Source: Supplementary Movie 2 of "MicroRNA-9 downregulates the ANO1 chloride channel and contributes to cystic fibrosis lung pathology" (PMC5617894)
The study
The authors work on cystic fibrosis (CF), in which the CFTR chloride channel is defective. They study another chloride channel, ANO1, in airway cells and test a target site blocker (TSB), a synthetic oligonucleotide designed to bind the 3'UTR of ANO1 mRNA at a predicted microRNA site.

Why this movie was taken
It compares single cells in one field. Human CF bronchial epithelial cells (CFBE41o-) were transfected with the halide-sensitive fluorescent protein YFP-H148Q/I152L (shown green). About 24 h later, cells were microinjected with ANO1 TSB or control TSB. Texas Red dextran was co-injected with ANO1 TSB to identify those cells; no red signal or label is visible in the first and last frames, so which cell got which is not marked there. Four hours after microinjection, iodide was applied by microperfusion. Iodide entering a cell quenches YFP, so the rate of dimming is used as a readout of chloride channel activity. Widefield microscope, 63x objective, 1 image every 10 s; 19 frames. No clock or scale bar is visible; the moment of iodide addition is not marked.

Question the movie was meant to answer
How does YFP fluorescence in each cell behave over time when iodide is supplied, and do the cells differ?

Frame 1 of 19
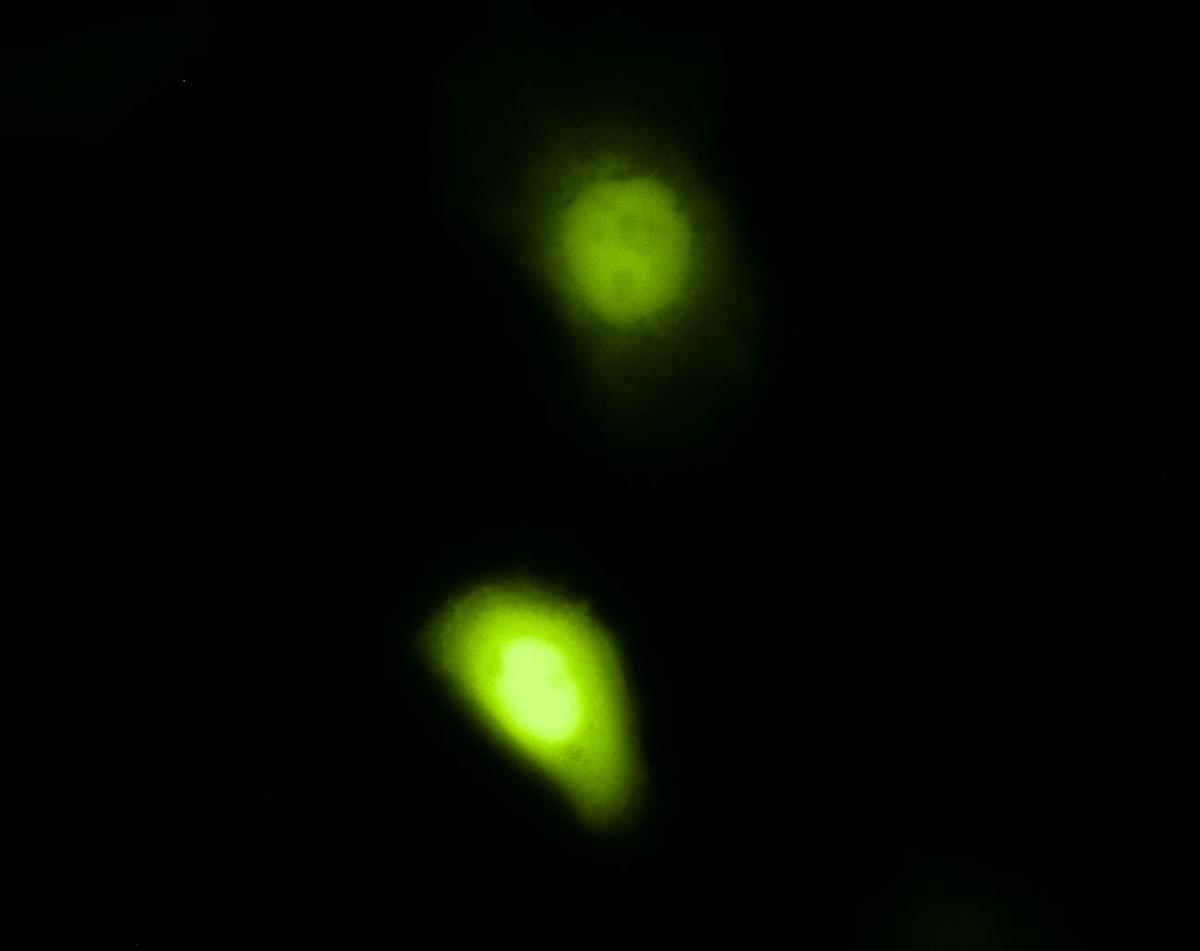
These CF bronchial epithelial cells lack working CFTR, so moving chloride across their membrane depends on other routes such as ANO1, a calcium-activated channel that also passes iodide. MicroRNAs generally limit protein output by binding an mRNA's 3'UTR. The ANO1 TSB is designed to cover one such site, so the injected cell should make more ANO1, and four hours may be enough for new channels to reach the membrane. The experiment will probe this with iodide: once inside, it binds the YFP and quenches it, so faster dimming means faster entry.

For now, both main cells hold fluorescent YFP, and a single frame cannot show whether iodide has arrived. The YFP fills cytoplasm and nucleus, as expected of a small soluble protein. It is strongest over the nucleus, probably because the cell is thickest there, and darker patches inside are probably nucleoli that exclude it. The compact, tapered cell is much brighter than its neighbour, whose broad, round nucleus stands out against faint, spread cytoplasm. This probably reflects unequal transfection and cell thickness, and says little about channel activity. Each cell must therefore be judged against its own start, and the bright nucleus looks near saturation, which could hide early quenching. Nothing here identifies which cell received ANO1 TSB.

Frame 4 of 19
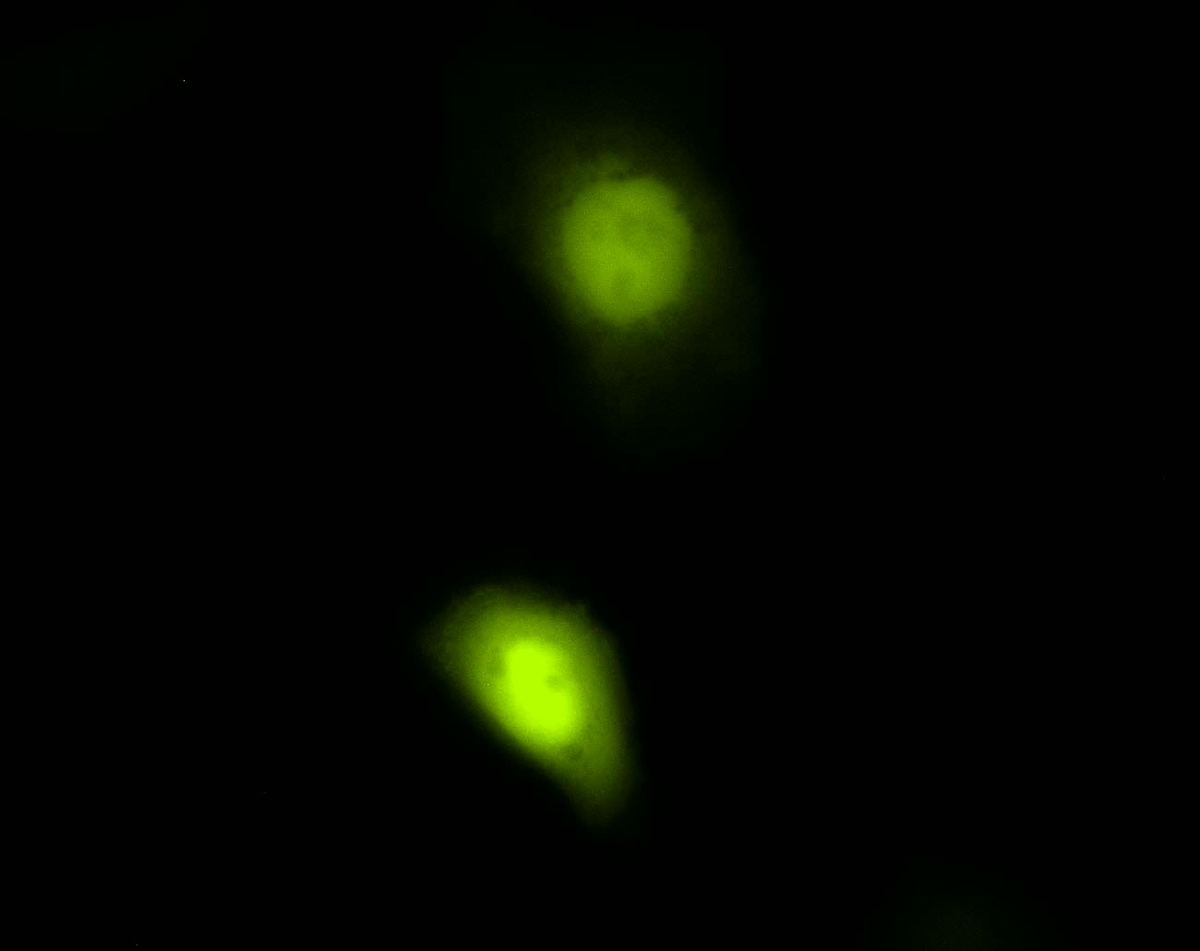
Iodide has probably started to enter the compact cell and quench its YFP. The cell holds its brightness for about the first 10 s, then dims over the next 20 s, clearly in the cytoplasm and also in the nucleus, where the nucleolus now stands out. Dimming in both compartments fits a small ion that spreads through the cytosol and passes nuclear pores within seconds, so entry across the plasma membrane probably sets the pace. In YFPs of this kind, bound iodide favours the protonated, non-fluorescent chromophore; the protein itself is not lost.

The round-nucleus neighbour dims only slightly. Steady photobleaching should have begun at once and taken a similar fraction from both cells, so it explains the compact cell's delayed fall poorly. Higher anion conductance there, as more ANO1 would give, is a plausible cause, but earlier iodide arrival or a larger surface-to-volume ratio could also contribute. Nuclear saturation makes its cytoplasm the safer comparison for now.

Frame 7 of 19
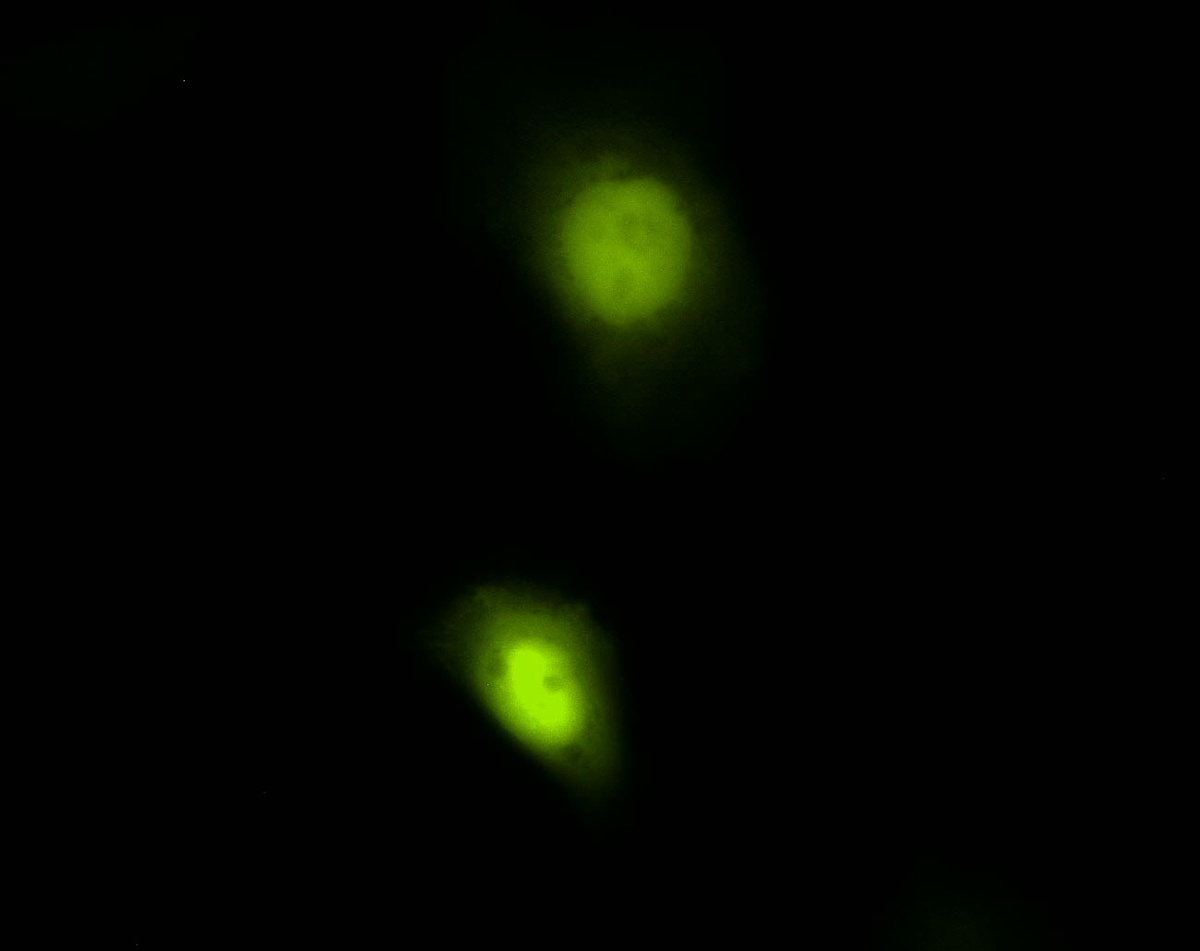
Iodide is probably still building up in the compact cell, but YFP quenching is slowing. Its cytoplasm loses about a third of its remaining brightness in the first 10 s of this interval, then fades by only about a tenth per 10 s. As iodide fills the cytosol, its inward gradient shrinks and fewer YFP molecules remain unbound, so each further ion quenches less. The tapered end fades from view without clear retraction, as thin cytoplasm would when its YFP dims. The opposite rim briefly brightens again in patches, which quenching cannot do, so small movements of thin cytoplasm probably add to the change at the edge. The nucleus dims less, but still looks almost flat at its brightest, so saturation probably hides part of its loss.

The round-nucleus neighbour barely changes, which weakens photobleaching further. Late iodide arrival also becomes less likely, since an even perfusion should cross this short gap within seconds. I earlier suggested surface-to-volume ratio, but the neighbour looks more spread and should, if anything, fill faster. Higher anion conductance in the compact cell now fits better, though whether ANO1 carries it remains unshown.

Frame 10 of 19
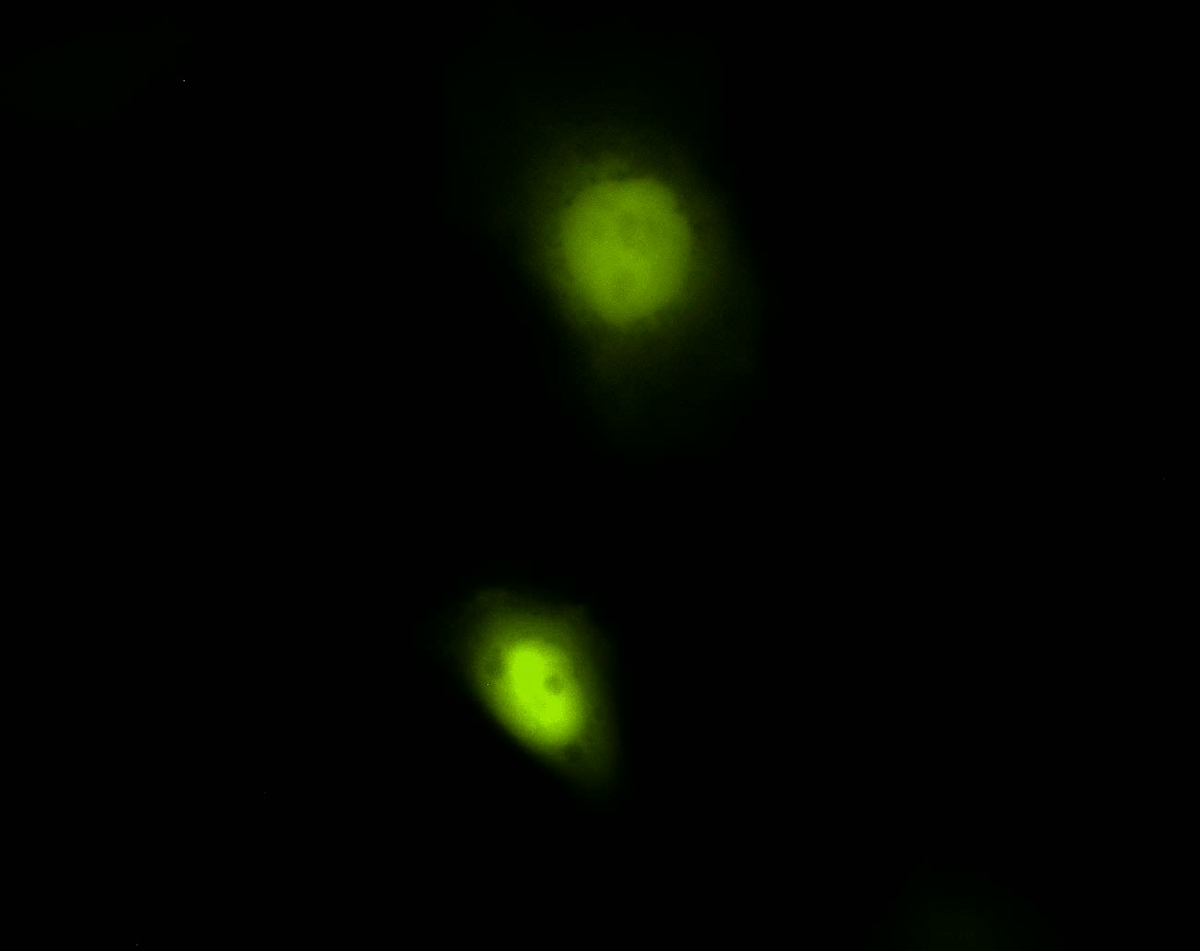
Iodide probably continues to enter the compact cell, but more slowly. Its outer cytoplasm loses nearly a third of its remaining fluorescence over 30 s and the cytoplasm beside the nucleus nearly a fifth, mostly in the middle 10 s, while the nucleus changes little. Cytoplasm that was never saturated shows the same slowing, so the slowing is probably real and not just nuclear saturation. Free iodide should even out across a cell this size within seconds, so a lasting iodide gradient is unlikely to make the edge fade faster. Thin cytoplasm that shifts or thins could do so, and the display's dark floor exaggerates losses in dim regions. A focus change is less likely, because the neighbour stays equally sharp. My earlier reading of cytoplasmic dimming as a clean measure of entry therefore needs caution at the cell edge. The nucleus starts to show texture within its flat bright area, as expected if quenching is bringing it out of saturation.

The round-nucleus neighbour fades slightly in both compartments, without a step. A small background anion leak or photobleaching could each explain this, so its anion conductance still appears the lower of the two.

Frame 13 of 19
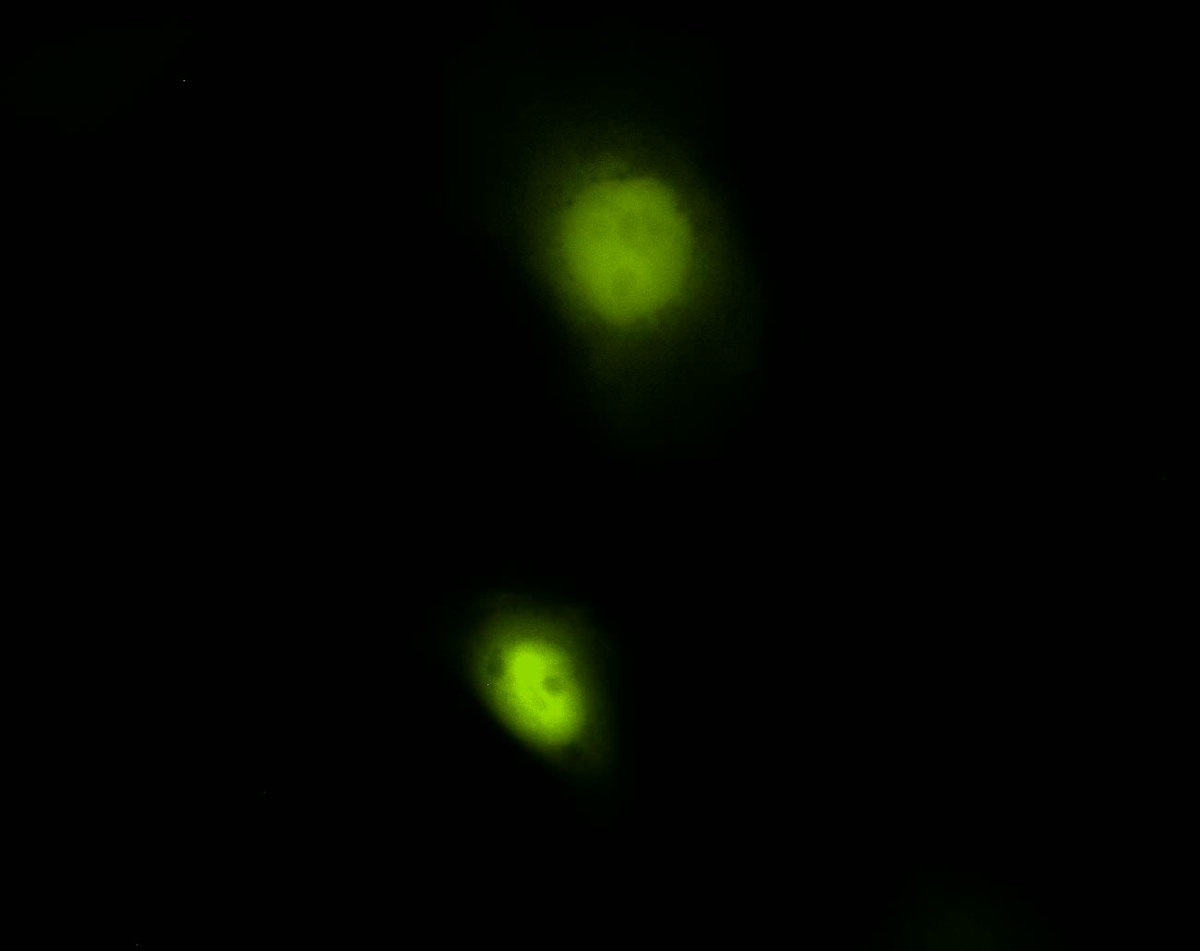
The compact cell's loss of YFP fluorescence is starting to speed up again, probably because iodide is still entering. Its cytoplasm dims by only a few percent in the first 10 s of this interval, by about a tenth in the next and by about a fifth in the last. Its nucleus dims by about 3% in each step, and a second dark patch, probably another nucleolus, shows clearly beside the first as saturation eases. If iodide were simply filling the cell through a constant conductance, quenching should keep slowing, so this change needs another cause; more open anion channels is one possibility. From other work, this YFP variant is half-quenched by a few millimolar iodide. The cytoplasm is now far below half its starting brightness, so cytosolic iodide has probably already passed that level.

The cell's faint outer cytoplasm widens and fades again without steady retraction, so my earlier idea that it was thinning looks weak as a lasting change. The neighbour stays sharp and steady, so small movements of thin cytoplasm fit better than a focus change.

The round-nucleus neighbour loses only about 3% over the same 30 s, several times less than the compact cell's cytoplasm. Photobleaching may contribute a similar small share to both cells.

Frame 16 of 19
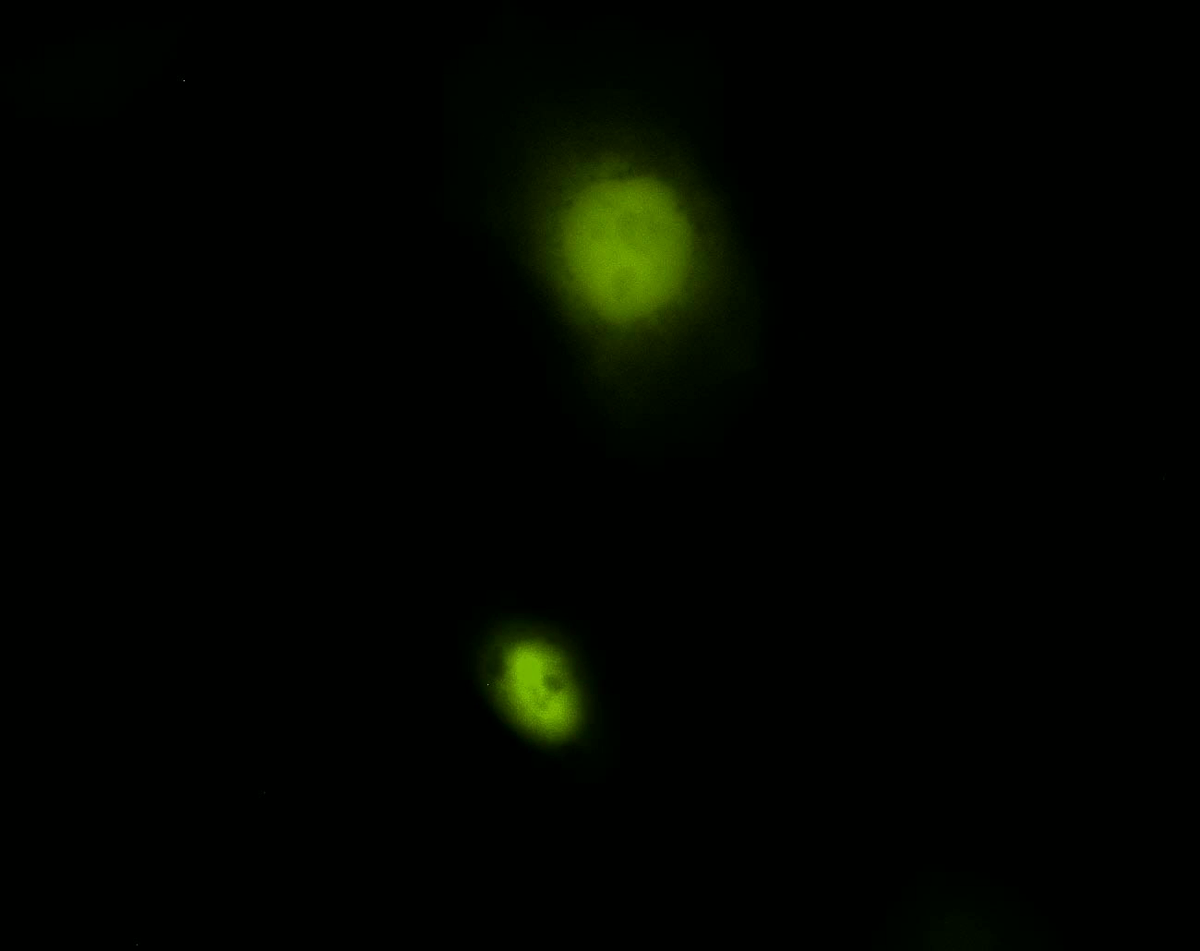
The compact cell probably keeps taking up iodide, and its YFP now dims faster than in the preceding minute. Its nuclear YFP, now mostly out of saturation, falls by 7 to 8% at every 10 s step. Most of its cytoplasm has sunk to the dark floor of the display, leaving a narrow rim around the nucleus. Cytoplasm that was never saturated loses about twice as much in each of the first two steps as in any of the preceding three, so the end of nuclear saturation cannot explain the speed-up. The neighbour shows no such change, so a lamp, focus or field-wide perfusion change is also unlikely.

A rise in this cell's anion conductance would fit. Chloride leaving as iodide enters could balance the charge and sustain the exchange. ANO1 needs cytosolic calcium to open, and no calcium agonist is mentioned, so resting or slowly rising calcium may be enough; volume-regulated or other anion channels could also contribute. Leakage of YFP from a failing cell could look alike.

The round-nucleus neighbour loses only 2 to 3%, continuing the smooth decline it has shown from the start, as photobleaching or a small leak would. Its anion conductance again looks lower, but the frames identify neither the channel nor which cell received ANO1 TSB.

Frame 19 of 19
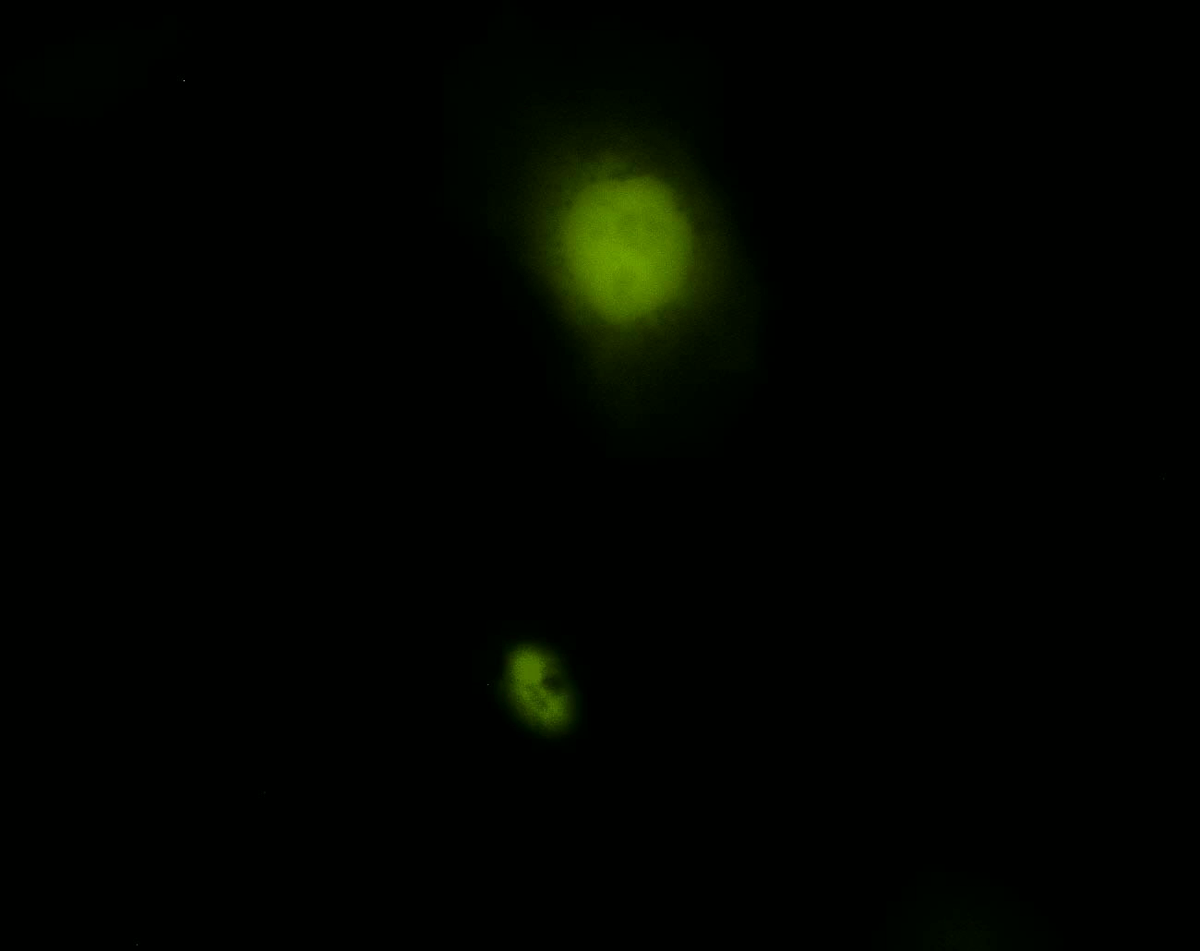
The compact cell probably goes on gaining iodide to the end, and its fastest nuclear dimming comes last. Its nuclear YFP loses only about 3% in the first 10 s of this interval, then about a fifth and nearly a third in the next two steps. The remaining cytoplasm beside the nucleus pauses and falls at the same times. Saturation cannot explain this, because the nucleus already showed texture well below its bright plateau. A shrinking iodide gradient should slow uptake, so conductance may have risen further, or the membrane may be failing and letting iodide in or YFP out. The cytoplasmic rim is nearly gone while the nucleoli stay sharp; the display's dark floor exaggerates how completely the cytoplasm has dimmed.

The neighbour loses only about 2%, and its nucleus now outshines the compact cell's, reversing their starting order. Shared photobleaching or a general iodide leak cannot easily explain this. Higher anion conductance in the compact cell fits best, as expected if it received ANO1 TSB, but its identity is unmarked. Recovery after iodide washout would separate quenching from YFP loss, and an ANO1 inhibitor would test the channel.

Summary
These CF bronchial cells lack working CFTR, so iodide must enter by other anion pathways, among which ANO1 is a candidate. Blocking a microRNA site on ANO1 mRNA is expected to raise channel protein; iodide that enters then binds YFP and quenches it without destroying it. The compact cell starts much brighter than its round-nucleus neighbour. It holds for about 10 s, then its cytoplasm loses about 60% of its brightness by 40 s. Dimming is slower from about 50 to 110 s, even in cytoplasm that was never saturated, and then speeds up again from about 120 s, with short pauses. The nucleus dims fastest in the last 20 s, while the cytoplasm almost disappears and the nucleoli stay sharp. The neighbour fades smoothly from the first frame, fastest at the start, and loses about 18% of its nuclear signal in 180 s. Two very faint cells at the field edge also fade gradually. The simplest reading is faster iodide entry into the compact cell, probably through a higher anion conductance. Neither the channel nor its protein level is seen directly.

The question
The cells clearly differ. The compact cell loses nearly all its visible cytoplasmic YFP fluorescence and most of its nuclear signal, whereas its neighbour fades slightly. Frames 1, 4 and 7 show the early divergence; frames 13, 16 and 19 show the late second fall and the reversal in brightness. The neighbour's smooth, decelerating loss looks like photobleaching, and other work found that cells with this YFP but no added iodide pathway were not measurably quenched by iodide (PMC3597608, PMC4596302). The movie therefore answers the descriptive question clearly, but gives rates only partly: the compact nucleus is saturated early, a dark floor in the display exaggerates losses in dim regions, and iodide arrival is unmarked. It does not show that ANO1 TSB caused the difference. The compact cell would fit ANO1 TSB, but injection identities are unmarked and only one cell dims fast.

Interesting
First, the compact cell's fluorescence falls in two phases. Iodide filling a cell through a constant conductance should only slow down, so the late speed-up suggests that conductance rose, for example through calcium or cell volume, or that the membrane began to fail. I am confident of the speed-up but not of its cause. Calcium imaging, iodide washout and a co-expressed iodide-insensitive protein would separate these.

Second, the compact cell's nuclear YFP appears to outlast its cytoplasmic YFP. Early saturation, greater thickness and the display's dark floor probably explain most of this; weaker nuclear quenching is possible, but my confidence in it is low. Confocal imaging at unsaturated exposure, without background clipping, would test it.

Third, the compact cell keeps dimming although no calcium agonist is mentioned. Resting calcium, or calcium raised by injection, might keep ANO1 open, or another anion channel may carry iodide. The slow cell is also more spread and has a larger, rounder nucleus, so cell-cycle stage or spreading could alter conductance independently of the TSB; this is a guess. An ANO1 inhibitor, ANO1 knockdown and many identified injected cells would test these.

